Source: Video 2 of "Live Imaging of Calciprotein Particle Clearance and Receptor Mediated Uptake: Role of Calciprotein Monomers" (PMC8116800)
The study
The plasma protein fetuin-A binds calcium phosphate clusters to form small complexes, calciprotein monomers (CPM), and larger calciprotein particles. The authors inject fluorescent versions into mice and ask how each is cleared.

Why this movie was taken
It follows CPM in the kidney of a living, anaesthetised adult C57BL/6 mouse by intravital two-photon microscopy. Green: Alexa488 on the bovine fetuin-A used to make CPM; the preparation also contains much labelled free fetuin-A. Blue: Hoechst 33258, nuclei. The mice are described as expressing membrane tdTomato (red), but red is not obvious in the two frames checked. CPM were injected into the tail vein a few seconds after recording began. The field is a renal filtration unit (glomerulus and surrounding tubules). Distal tubules show punctate autofluorescence before injection. Single panel; printed clock 0.0 to 60.0 min; scale bar 50 µm.

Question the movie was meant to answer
Where in the kidney does the green label appear after injection, when, and how does its distribution change over the hour?

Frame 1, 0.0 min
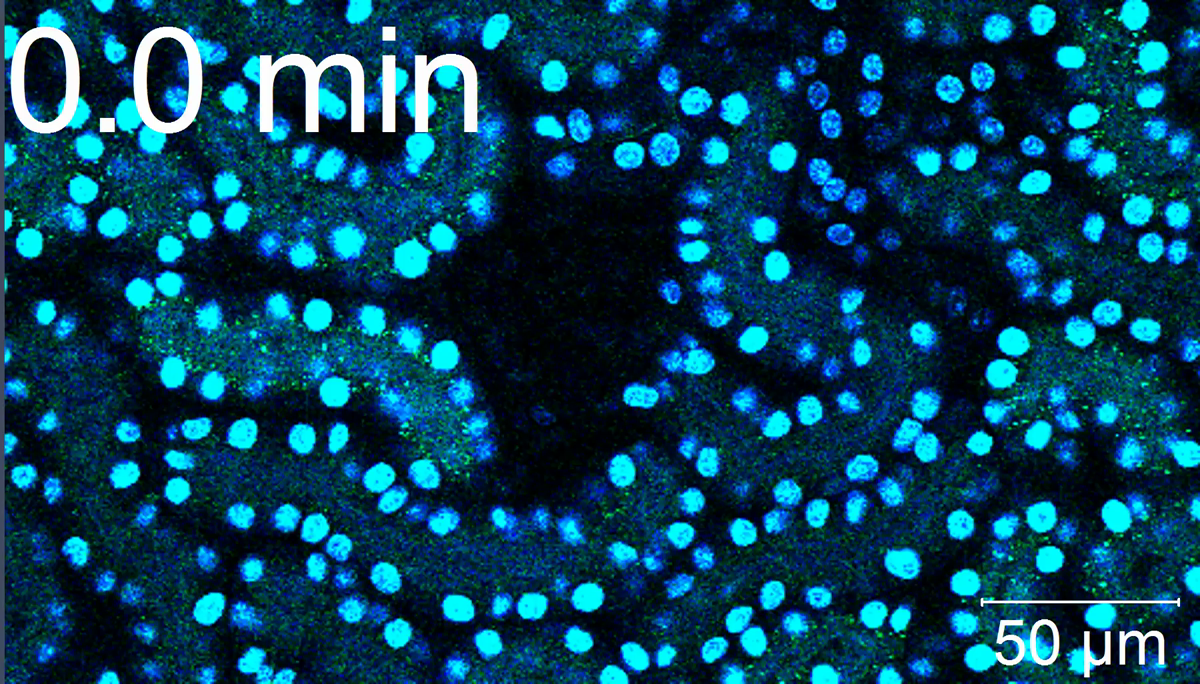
A kidney filtration unit in a living mouse is at its baseline, before any labelled fetuin-A is detectable in its blood. Normally, blood enters the glomerular capillaries, where endothelium, basement membrane and podocytes let water and small solutes into Bowman's space while holding back most large plasma proteins. The filtrate then flows down the tubule, and from other work, proximal tubule cells retrieve filtered proteins by apical endocytosis, largely through megalin and cubilin. Peritubular capillaries run between the tubules.

Hoechst-stained nuclei line up along the winding tubule walls, outlining the epithelium. The large nucleus-poor space among them is probably the glomerulus or a large vessel; its lack of signal leaves this open until plasma is labelled. The dark gaps between tubules, where capillaries and interstitium lie, are likewise unlabelled. The faint haze and fine puncta inside the tubule cells must be mostly autofluorescence, as nothing has arrived; the tubules richest in puncta are probably distal.

The experiment asks whether small fetuin-A–mineral complexes cross the filter and enter tubule cells. Label should reach vessels first, then perhaps lumens and apical cytoplasm. Because free labelled fetuin-A is also injected, the fluorescence will report the protein, not intact CPM alone.

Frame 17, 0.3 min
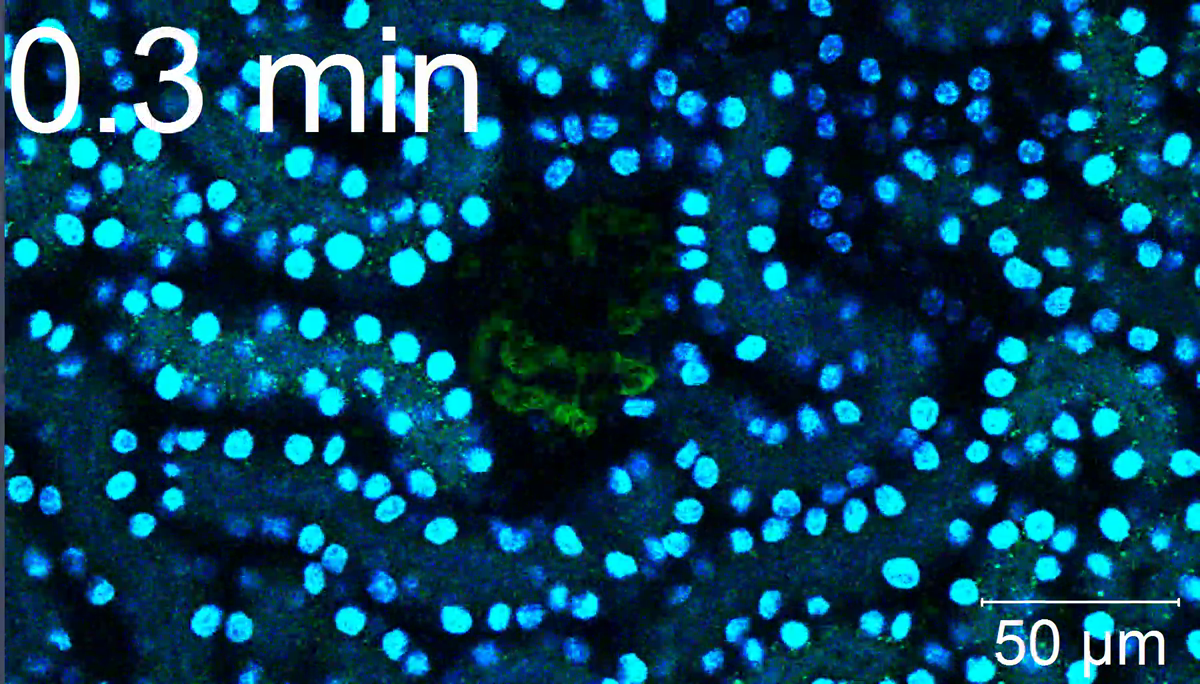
The injected fetuin-A has reached the kidney, and its first stop here is the glomerular capillary tuft. The nucleus-poor space stayed dark through 0.2 min. By 0.3 min, labelled plasma traces looped, folded channels inside it, which settles the earlier uncertainty: this is the glomerulus rather than a single large vessel. Some loops are clearly brighter than others, probably because the front of the bolus fills branches unequally or because parts of the tuft lie out of the focal plane.

The gaps between tubules are still dark. That fits the kidney's serial circulation, in which blood passes through glomerular capillaries before the efferent arteriole delivers it to the peritubular network. The label's looped pattern suggests it is still mostly within vessels. No filtrate signal is detectable around the tuft or in tubule lumens, though a small filtered amount could be too faint to see. The tubule puncta have not clearly increased, supporting their reading as autofluorescence.

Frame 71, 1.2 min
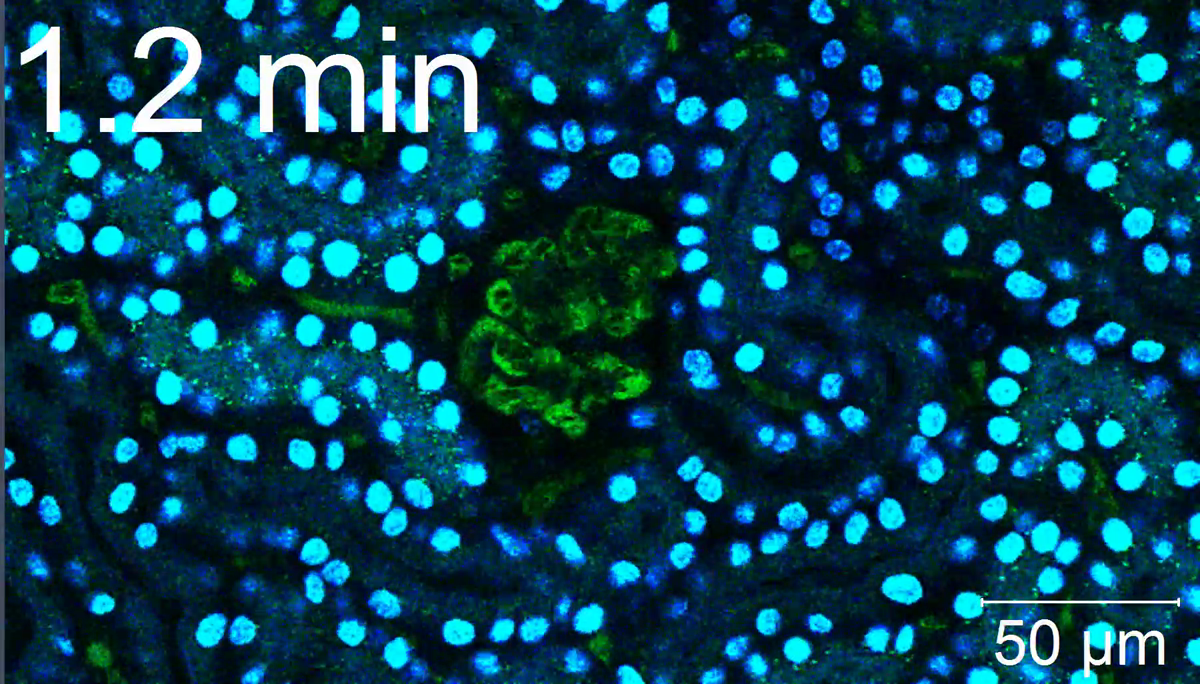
The injected bolus passes through the kidney in a few seconds, and labelled plasma then settles at a steadier level in the glomerular tuft and the peritubular network. Slender vessels between the tubules carry label 1 to 2 seconds after the first loops light up, still at 0.3 min, confirming the serial route. Tuft and capillaries peak together within about five seconds, then fall to roughly half by 0.45 min and hold there, which fits a concentrated first pass followed by mixing with unlabelled plasma. Many glomerular loops are bright at the rim and darker inside. Red cells excluding label from the centre could explain this, as could label held at the capillary wall.

From about 0.6 min, the closed lumens of several tubules open into dark slits. The tubule curving away from the glomerulus opens first, and slits in tubule lengths further from the tuft follow about 15 seconds later, while nearby nuclei barely move. That order favours a wave of filtrate flow, perhaps raised by the injected volume, over a focus shift. The slits and Bowman's space remain dark, so any filtered label is below detection, and no epithelial uptake is evident yet.

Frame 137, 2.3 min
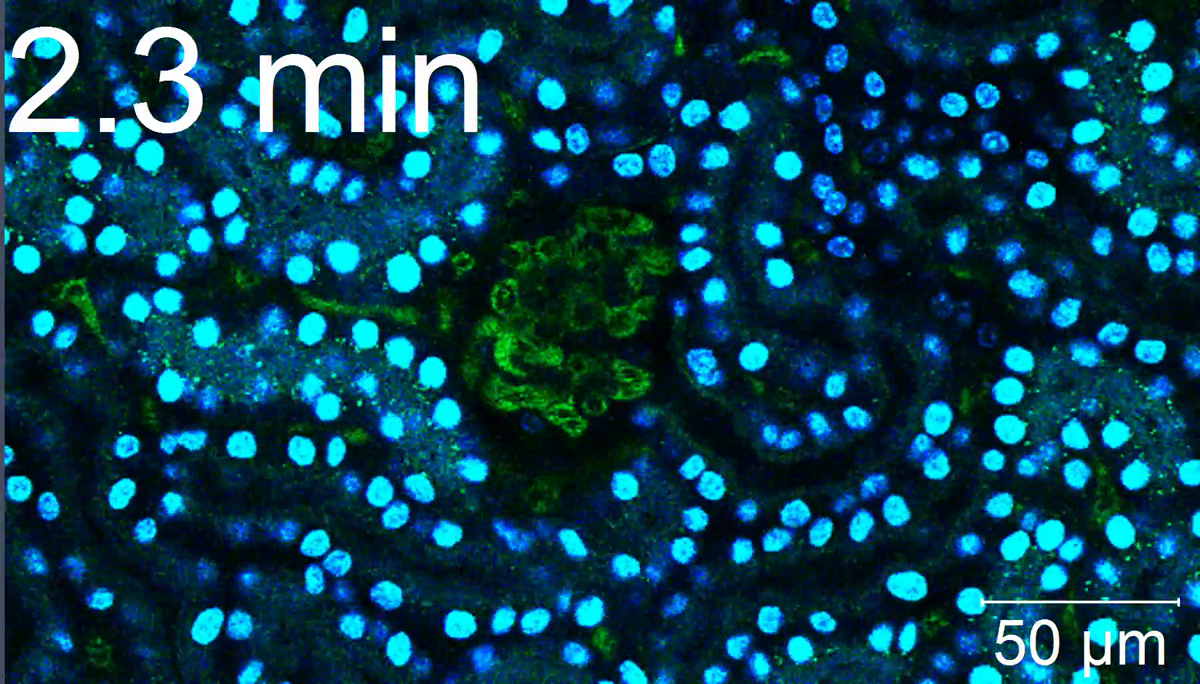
The first capture of filtered fetuin-A appears to begin in this minute, while the plasma supply holds steady. The glomerular tuft and the slender peritubular capillaries keep their label with almost no net change, so mixing after the bolus is essentially complete and clearance from plasma is too slow to see.

The lumen of the curved tubule beside the glomerulus is now wide open, several micrometres across and dark, as the other opened tubules are. From about 1.7 min a thin, faint line of label begins to border it, strongest nearest the glomerulus and roughly doubling by 2.3 min, while the presumed distal tubules do not change. A line at the apical face fits filtered protein binding the brush border or entering endosomes just beneath it. It is weak enough to remain tentative, and the lumen staying dark fits dilute, fast-moving filtrate.

Several glomerular loops and capillary cross-sections between tubules still appear as rims with dark centres. One small peritubular vessel alternates between a filled spot and a ring, which favours red cells passing through labelled plasma over stable binding to the wall alone, although slight tissue motion could also change the profile. Bowman's space remains dark.

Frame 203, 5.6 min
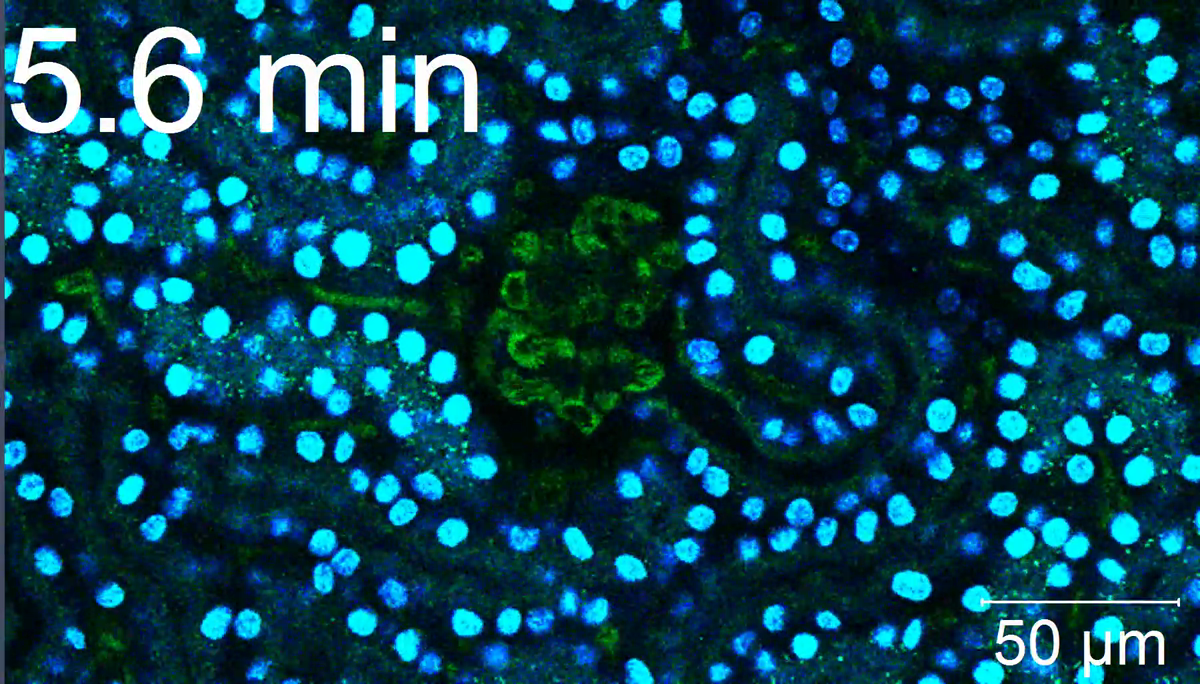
The tubule beside the glomerulus is now clearly gathering filtered fetuin-A at its apical face, while the plasma keeps most of its label. The faint line bordering the lumen of the curved tubule strengthens steadily from 2.3 to 5.6 min and extends around the bend, staying brightest near Bowman's space, with which the lumen appears continuous. That position fits the earliest proximal segment, where megalin and cubilin would probably capture filtered protein first. The lumen itself stays dark, as expected if filtrate is dilute and fast-moving.

The tuft dims by only about a tenth. Vessels change in different directions: one just below the tuft fades while a capillary beside it brightens. Nuclei shift after about 5 min, so a change of plane explains these local differences better than clearance from plasma.

The lumens remain wide to about 3 min. By 5.6 min the slits in tubule lengths further from the glomerulus have begun to fill in, suggesting that the surge of flow is easing, while the curved tubule stays open. The presumed distal tubules show no gain in overall label, consistent with autofluorescence.

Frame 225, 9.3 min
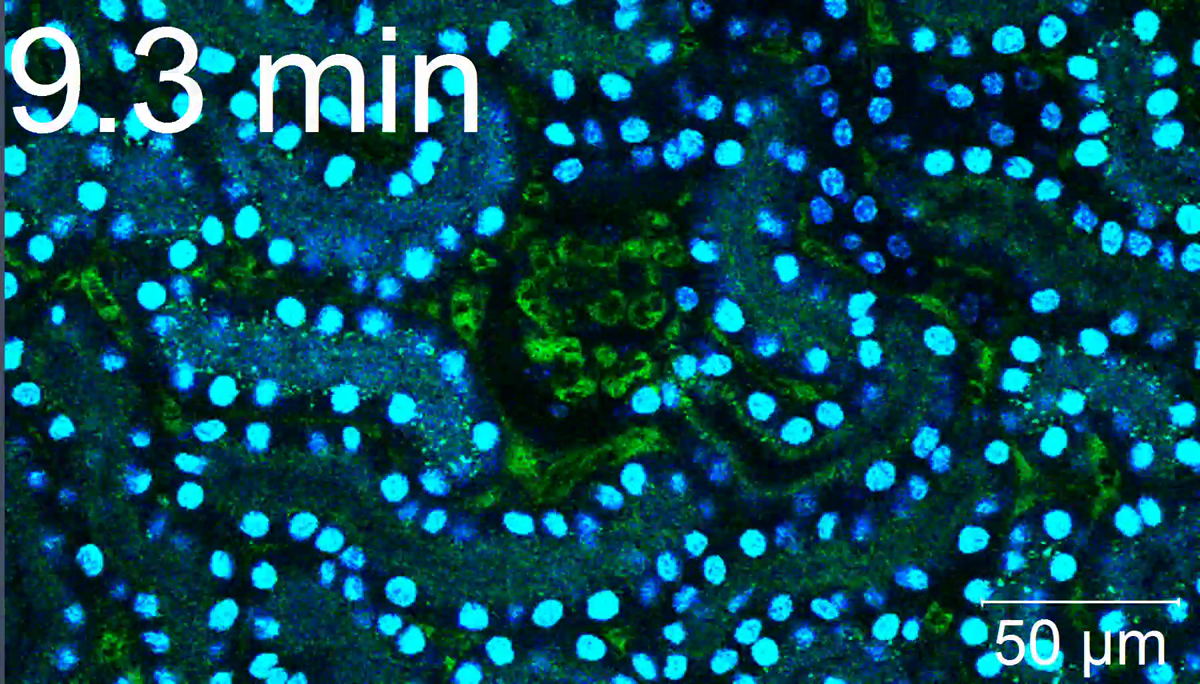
Filtered fetuin-A keeps building up at the proximal apical border as the opened tubules close again. Label lining the curved tubule beside the glomerulus rises by more than half between 5.6 and 8.6 min and borders both sides of its lumen. A fainter, more diffuse gain spreads through other tubules, including the upper arm of this one and the tubule on the far side of the tuft, while the presumed distal tubules stay level. That contrast fits capture by several proximal segments, strongest in the first.

Over the same minutes the dark slits fill in, first in the tubules further from the glomerulus and then along the bend, leaving the mouth of the curved tubule open longest. This probably marks the end of the flow surge, with opposing brush borders coming back together.

Labelled fetuin-A is still plentiful in the glomerular loops and peritubular capillaries. These vessels hold steady to 8.6 min, and the extra capillaries that appear by 9.3 min arrive as nuclei shift and the tuft changes outline, so they reflect a new focal plane. Many contain dark, cell-sized gaps, which fits red cells displacing labelled plasma and argues against leakage into the interstitium. Bowman's space remains dark.

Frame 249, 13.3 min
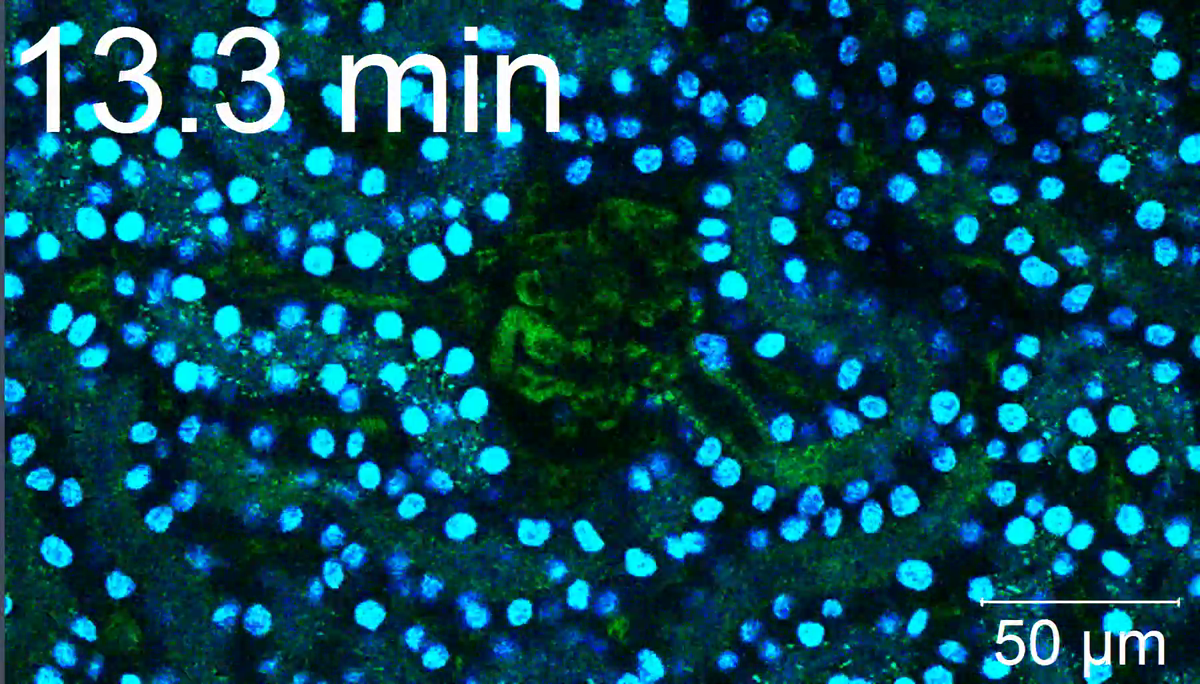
The proximal epithelium gathers much more of the filtered fetuin-A, while plenty still circulates. Up to 12.6 min the glomerular tuft holds its label with little net change, so plasma clearance is not obvious. Over the same minutes, label around the bend of the curved tubule more than doubles, and the tubule on the far side of the tuft gains a similar finely granular haze. The presumed distal tubules do not gain, so this is not a general brightening.

At 13.3 min the nuclei and tuft outline change abruptly, returning to a plane close to that seen at 5.6 min, and the dimmer vessels there mostly reflect that shift. The comparison shows that the lumen has closed around the bend and in the longer tubules, but persists as a dark slot at the tubule's mouth. The two apical lines flanking this slot therefore run into a broader labelled patch where the walls now meet, probably opposed brush borders and apical endocytic cytoplasm, although labelled filtrate trapped in a narrow lumen could contribute. The fainter patch in the second tubule suggests that capture is not confined to one segment.

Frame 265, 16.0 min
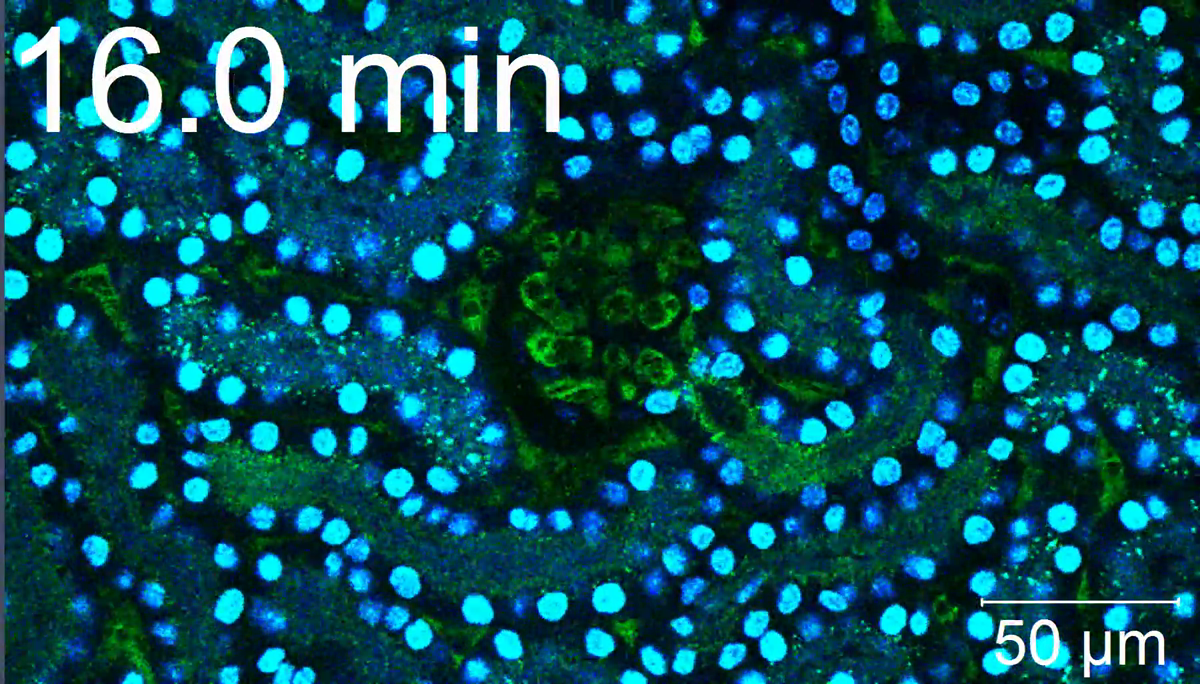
The first stretch of proximal tubule goes on collecting fetuin-A, while the label further along it has levelled off. The focal plane shifts again between 13.3 and 13.8 min, and the peritubular capillaries, including the vessel just below the tuft, become clearer with that shift, confirming that their dimming at 13.3 min was optical rather than rapid plasma clearance.

The plane then holds nearly still, so the next two minutes can be compared. At the tubule's mouth the label bordering the shrinking lumen rises by about a fifth to 16.0 min. The broad patch around the bend and the one in the second tubule stay level, and a weaker signal persists in a tubule on the far side of the curved one. All are finely granular and lie toward the tubule interior, away from the basal nuclei, which fits brush border and apical endosomes, although labelled filtrate could contribute. Continued gain only at the mouth suggests that the first cells now take most of what is filtered, though narrowing of the lumen also brings labelled borders closer together.

Bowman's space stays dark. The presumed distal tubules show no gain in overall label.

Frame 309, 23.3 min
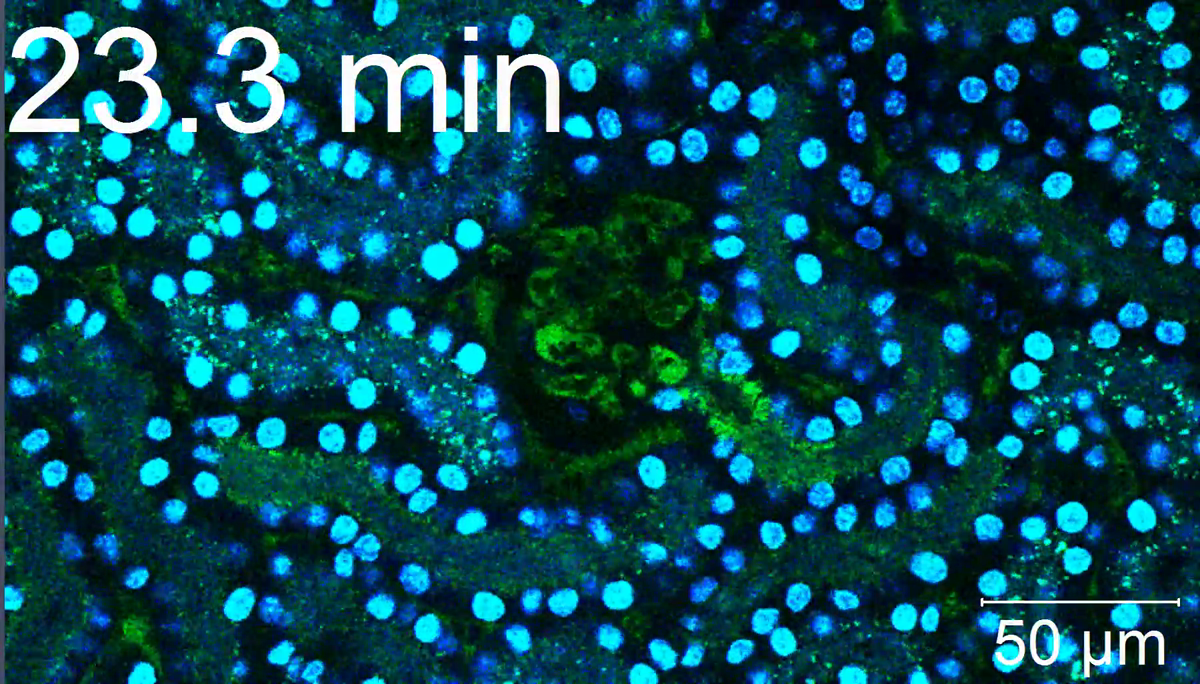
The earliest part of the proximal tubule keeps accumulating filtered fetuin-A, and capture is strongest where the tubule leaves the glomerulus. Label at the tubule's mouth rises by about a third between 16.0 and 23.3 min, and its two thin apical lines thicken into coarser, granular bands as the dark slot between them nearly closes. The build-up is gradual, which fits continued endocytosis into apical vesicles. Further along, the label around the bend and in the second tubule no longer gains and weakens slightly. The gradient therefore steepens, as expected if the first cells to meet the filtrate now take the most. By 23 min, label about 60 µm along is less than a third of that at the mouth.

The glomerular tuft keeps its overall label throughout, so plasma still supplies the filter. Between 22.1 and 23.3 min the nuclei hardly move. The changing brightness of individual loops and of the vessel below the tuft over that minute therefore probably reflects red cells redistributing the labelled plasma rather than a new plane or clearance. Bowman's space remains largely dark, and the presumed distal puncta look sharper in both channels, with no sign that this is Alexa488 uptake.

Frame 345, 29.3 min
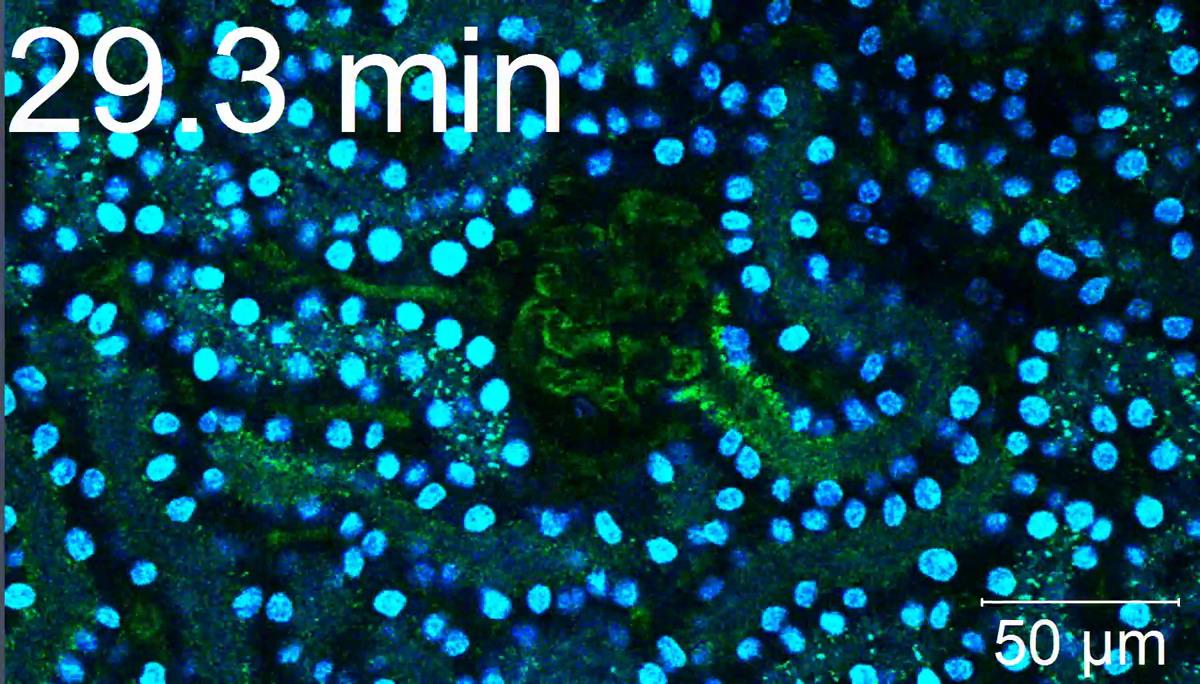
The first proximal tubule cells are holding on to captured fetuin-A while the glomerular capillaries beside them grow fainter. From about 25 to 29.3 min the tuft's loops dim and lose their brightest rims, yet granules at the tubule's start stay bright, ending as a comb-like row along the apical border with finer label across the tubule interior. This persistence favours protein bound at the brush border or held in apical endosomes over filtrate in transit, which should fall with the plasma supply.

The row also reaches a short way up beside Bowman's space, so capture probably begins right at the urinary pole. Label further along the curve remains weaker.

Nuclei change gradually throughout, showing a drifting plane, so the tuft's fading cannot be read as a clearance rate. One capillary left of the tuft even becomes clearer, and the second tubule's slight fading is equally ambiguous. The presumed distal puncta become brighter and coarser, but in both channels, which points to autofluorescence rather than uptake.

